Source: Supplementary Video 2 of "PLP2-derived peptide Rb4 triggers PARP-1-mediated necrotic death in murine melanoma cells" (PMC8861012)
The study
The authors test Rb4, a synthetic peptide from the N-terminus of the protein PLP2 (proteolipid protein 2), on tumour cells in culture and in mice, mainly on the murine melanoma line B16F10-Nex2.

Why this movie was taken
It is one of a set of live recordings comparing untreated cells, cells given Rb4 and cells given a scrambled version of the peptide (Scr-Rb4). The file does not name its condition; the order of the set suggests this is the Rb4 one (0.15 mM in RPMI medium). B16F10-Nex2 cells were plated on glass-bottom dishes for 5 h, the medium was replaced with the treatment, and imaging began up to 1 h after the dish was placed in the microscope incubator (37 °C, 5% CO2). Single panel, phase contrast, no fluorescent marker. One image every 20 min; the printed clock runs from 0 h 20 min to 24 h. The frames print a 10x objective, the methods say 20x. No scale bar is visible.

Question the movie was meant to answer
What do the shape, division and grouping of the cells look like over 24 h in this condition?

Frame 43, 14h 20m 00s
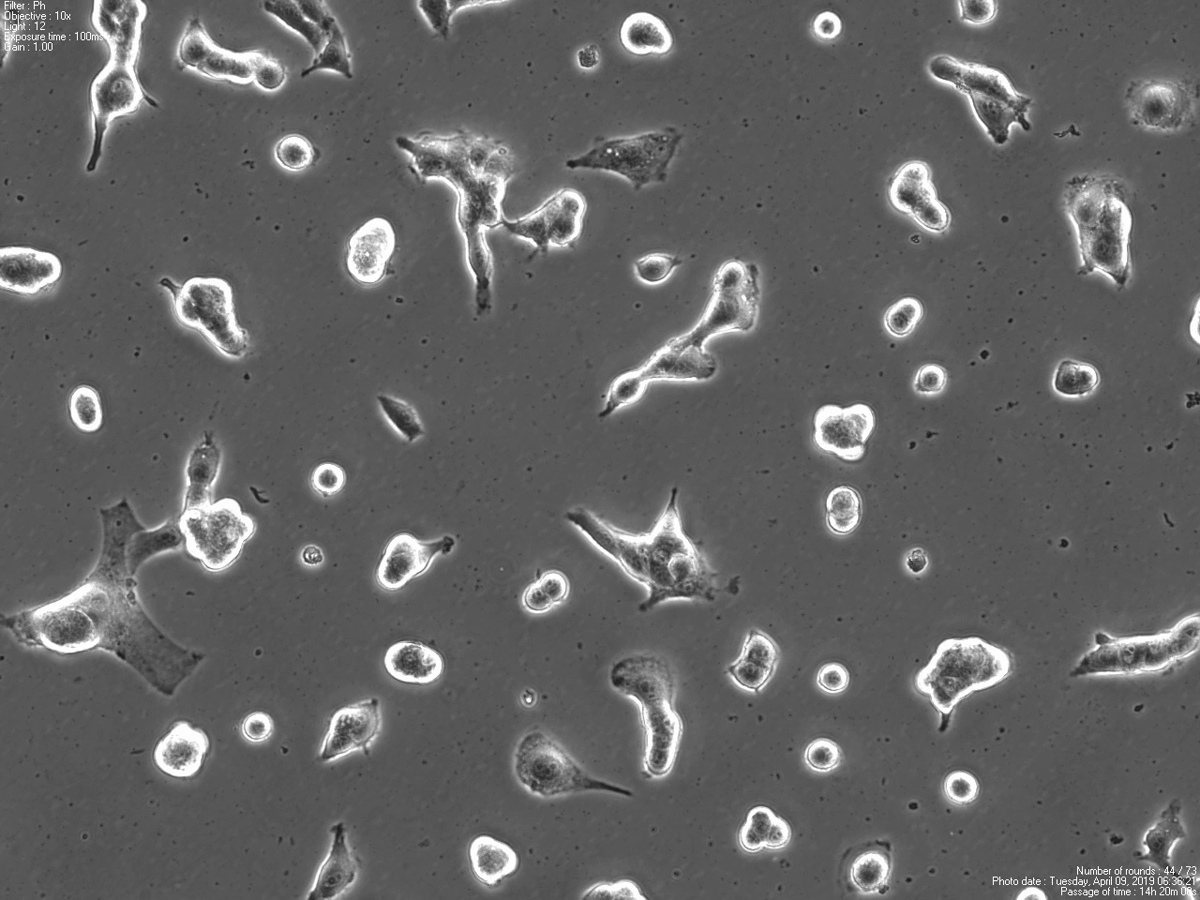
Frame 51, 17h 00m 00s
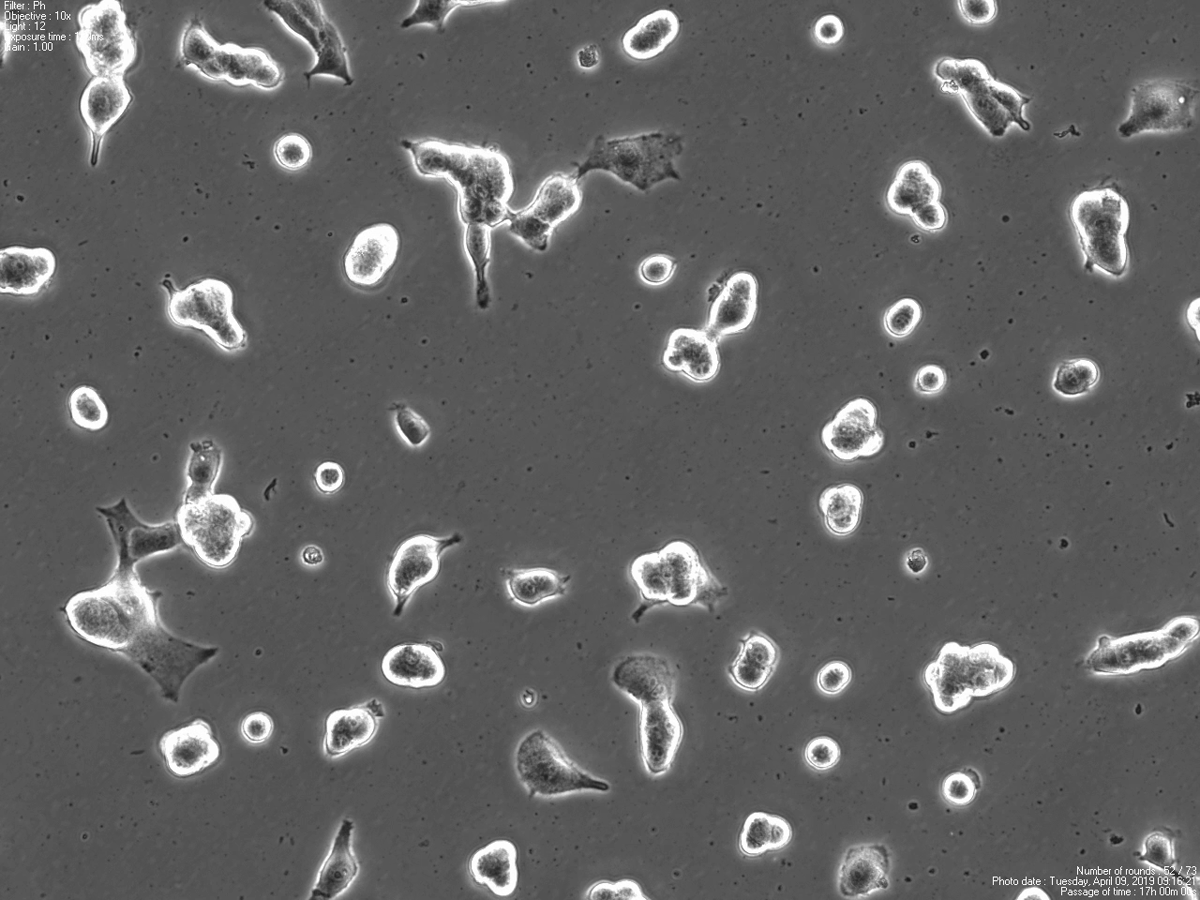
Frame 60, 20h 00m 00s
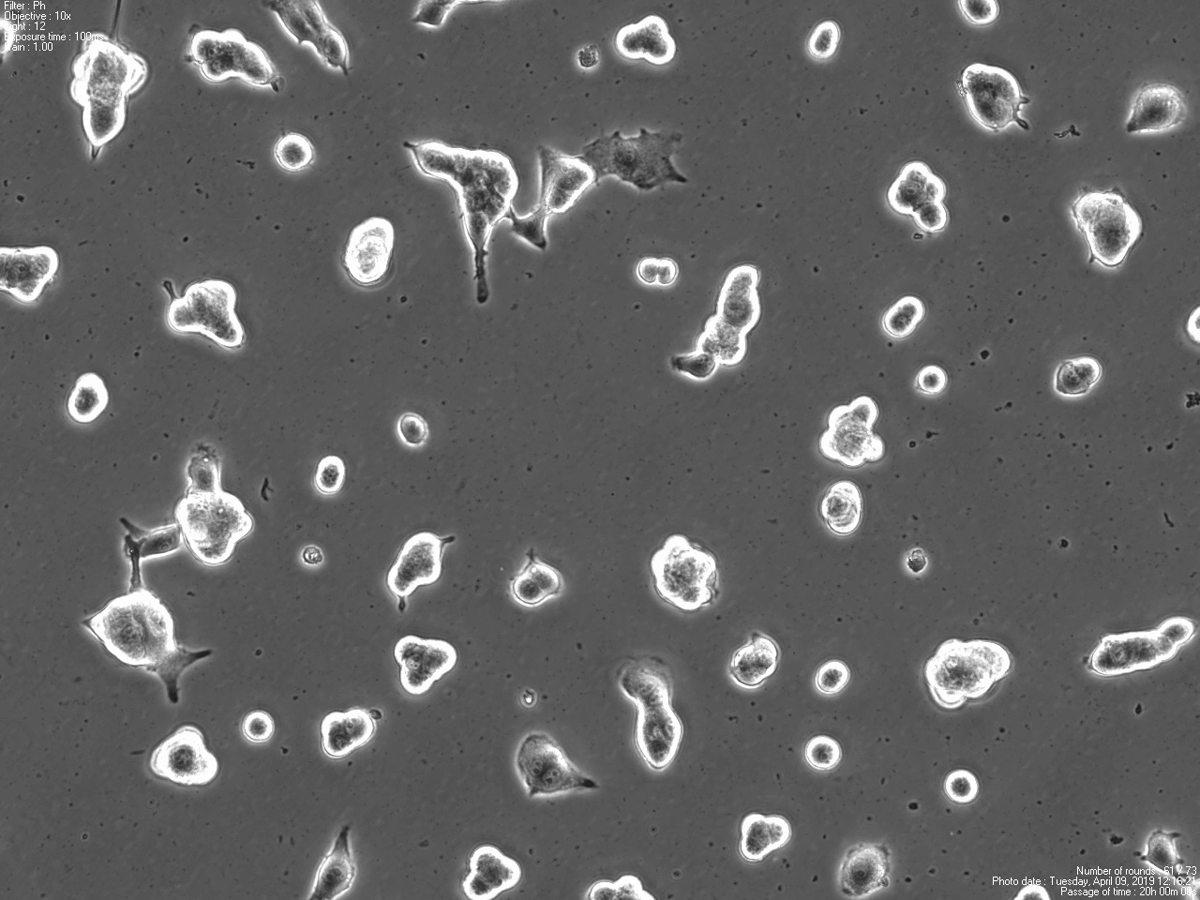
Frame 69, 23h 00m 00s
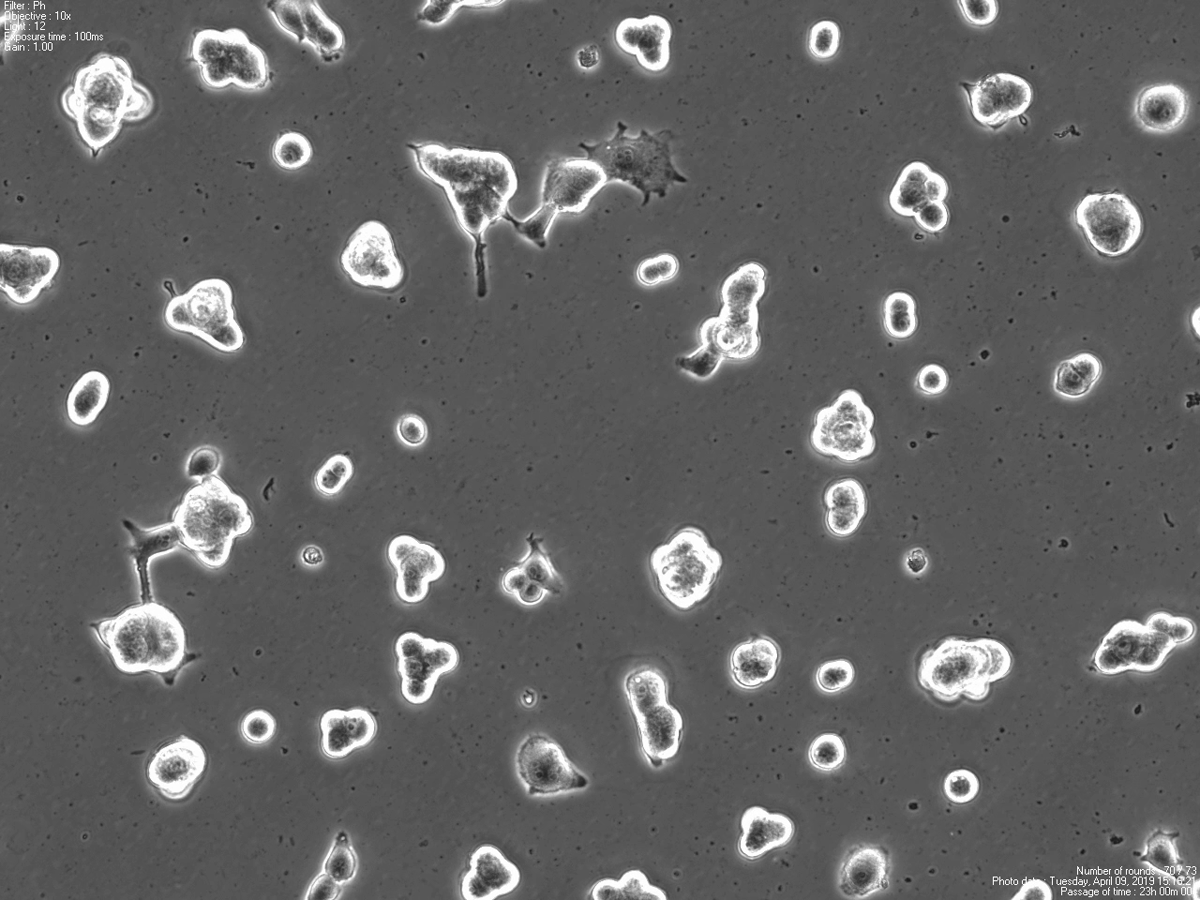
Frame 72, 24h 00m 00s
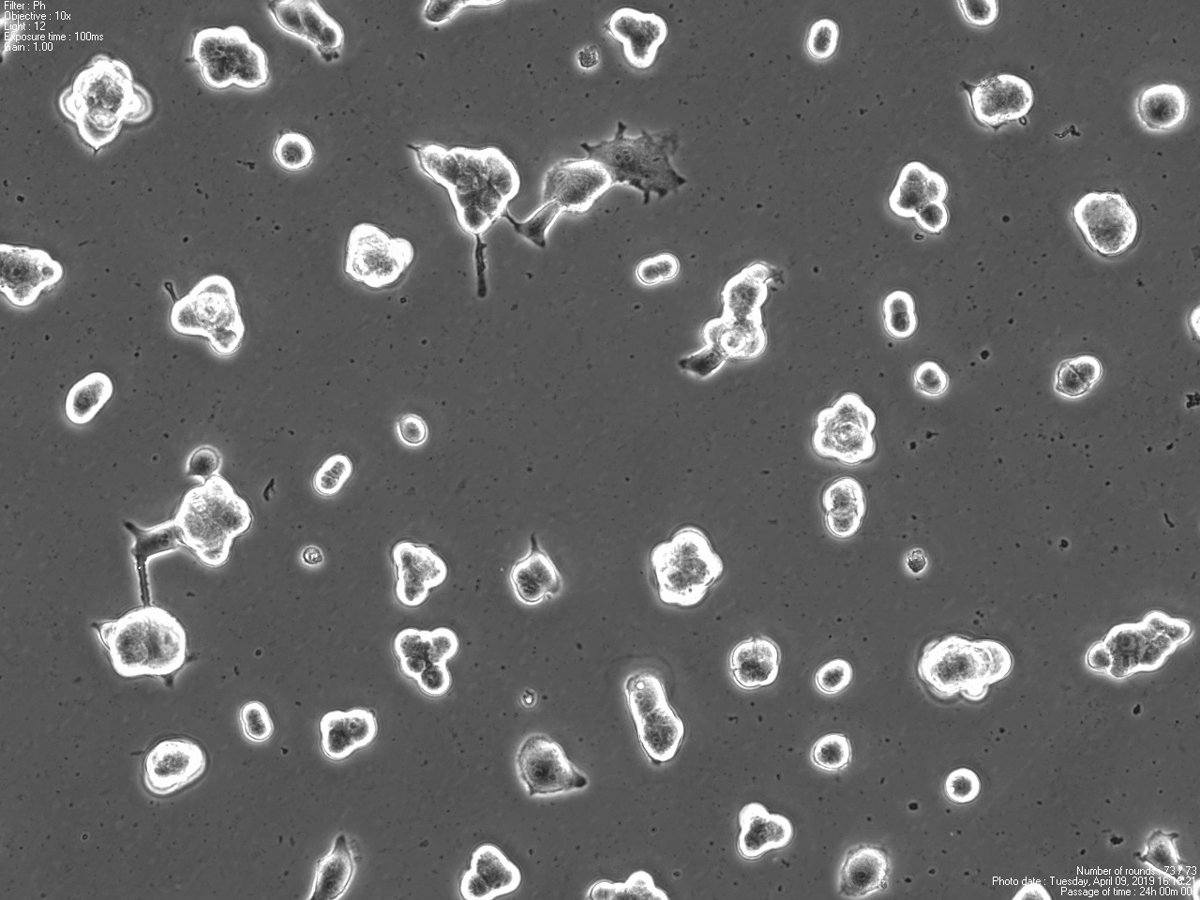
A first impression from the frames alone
A flat melanoma cell enters division without rounding, furrows, then heals into one binucleate cell that keeps its grip. The nucleus disappears from view at 14h 40min and a furrow cuts the cell at 15h. By 16h 40min it has one outline again, and two nuclei are visible in one cytoplasm from 18h to the end. The cell stays flat and anchored throughout. That separates failed cytokinesis from whole-cell rounding and argues that simple detachment is not its cause. Rb4 could affect abscission or midzone membrane as well as adhesion (inference). Adhesion is known to help daughters pull apart, and poor traction is the main alternative. Spontaneous failure in a polyploid-prone tumour line is also possible.

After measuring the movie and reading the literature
Flat melanoma cells start dividing, then re-merge
In one movie presumed to show the anti-melanoma peptide Rb4, three cells that enter division about 15-16 hours in pinch across the middle without rounding up, lose the pinch within about an hour, and in the clearest case end with two nuclei inside what looks like one cell.

Limits first: one field, an inferred condition label, no membrane or actin marker, and no adequate count of flat divisions in the controls. Cause and mechanism are therefore untested.

The first reader's description survives. An isolated, spread melanoma cell has one nucleus until 14h20. At 14h40 the nuclear outline is gone; at 15h00 a bright furrow parts two dark masses; within about an hour it fades, and from 17h40 to 24h two nuclei sit in a single outline. Spread area changes by about 4% through division, whereas two early dividers lose 35% and 48%. The furrow signal doubles and returns to its starting level. Drift and repeated frames are excluded.

It is not a single event. After 6 h I found seven division-like furrowing events in this movie. None gave two separated daughters. Four of seven lost the furrow, and these are all four that occurred after 14 h; three of them never rounded. The clearest repeat is an isolated cell at 16h20 with a furrow for one frame and no contraction. Only the target shows two nuclei beyond doubt. Before 4h20, two of five events clearly separate and three could not be classified.

Some evidence points the other way. One rounded pair at 12h40 lost its visible border and showed it again hours later, and two pairs in movie 3 did so within 1.5 h. A vanished border in phase contrast is thus weak by itself; for the target the weight rests on eight hours' persistence with adjacent nuclei. In the controls no lasting re-merging was seen among 40 enlarged events, but many were crowded and the detector favoured rounded cells. Five early control regions showed no flat division.

'Keeps its grip' needs tempering, since the cell shrinks slowly. Gross detachment is excluded as the cause; weak traction is not. Nothing specifically supports an abscission or midzone-membrane defect.

The paper says Rb4-treated cells did not replicate, and I found no account of mitosis or binucleation in its text or in Figs 1, 4, 6 and 8. It reports near-complete F-actin loss at 15 h, the hour of these failures. In HeLa, mild actin depolymerisation let a ring form and then fail in 17 of 19 mitoses. The economical reading is a known kind of failed cytokinesis, probably secondary to actin damage, in a setting where it was not described. What remains new is modest: in this field, late-dividing cells attempt division and fail.

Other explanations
1. Two daughters pressed together with an unseen membrane (15% for target, higher for P, W, A). FOR: R's border fades and returns hours later in this same movie; two Scr pairs look merged for 1-1.5 h, then part; K and J halves stay together. AGAINST: the target stays one smooth flat outline for 24 frames (49-72), and its nuclei abut.
2. Spontaneous failure in a polyploid-prone line (25%). FOR: giant or multinucleate-looking cells exist at the start; few events. AGAINST: four losses in 80 min in one field, none lasting among followed control divisions. Not excluded: control rate of flat failures unmeasured.
3. Weak adhesion or poor traction as main cause (20%). FOR: culture-wide rounding, slow shrinkage of the target; adhesion or stiffness loss causes post-furrow regression in fibroblasts. AGAINST: target and P are spread when the furrow forms and fades. This excludes gross detachment only.
4. Grip too strong to allow rounding (10%). FOR: flat geometry. AGAINST: no adhesion marker; footprint declining.
5. Abscission or midzone-membrane defect, as first suggested (10%). FOR: nothing specific. AGAINST: furrow visible for only 20-60 min, earlier than a late abscission failure would suggest (inference).
6. Fusion with a neighbour: excluded for the isolated target followed from frame 1; not for A or W, which touch other cells.
7. Rounding missed between frames: unlikely, since area is flat in successive frames. Control cells are often unrounded one frame BEFORE their bright pair, so only missing telophase rounding is distinctive.

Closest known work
Nearest, opened: PMC6525181. Mycalolide A depolymerises actin; phase time-lapse of HeLa shows normal segregation, apparent contractile ring, then failure in 17 of 19 mitoses with two nuclei in one cytoplasm; higher dose rounds cells up. Same: furrow then failure, binucleation, rounding of the culture. Differs: known actin poison, dose series and count. Left as new here: the same outcome in a culture presumed to have this peptide, with absent telophase rounding.
PMC4571092 (opened): soft substrates, fibroblasts ingress, form midbodies, then regress (about 23%). Same: regression. Differs: compliance or adhesion is the cause.
PMC3741384 (opened): detached cells stall near abscission; on reattachment some become binucleate. Differs: suspension.
PMC7423972 (opened): review; confinement that limits rounding disrupts mitosis, and actin depolymerisation or ROCK inhibition worsens it in gels.
PMC7077595 (opened by keyword): PLP2 knockdown, no match for cytokinesis, mitosis or binucleation.
Search abstracts only: PMC11099102 (spread multinucleate Dictyostelium dividing on glass) and PMC4891019 (chrysotile, cytokinesis regression). No PLP2 and division paper surfaced.

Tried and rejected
Two rounded bodies (x832 y515, frame 32; x83 y425, frame 34) become bilobed and close again. Each held two or more cells beforehand, so they are not counted. T (x1100 y245, frames 48-49) is a boundary inside a clump, not counted.
F (2h) and J (2h) look as if daughters re-merge, but F enters a cluster and J keeps a faint border; M lies in a group; all left unclassified.
The ridge index does not separate boundary from halo in rounded R (35-47.5 throughout), so it is used only for flat cells; J dips to 28.5 although its border is still faintly seen.
My first area for F (8431 px) included a neighbour; the tighter crop gives 5055 px. Areas for K, L and Scr cells failed and are unused. Halo fraction was contaminated by neighbours.
The motion-peak list may miss divisions inside clusters, and the early list came from viewing every second frame, so the counts are minimums.

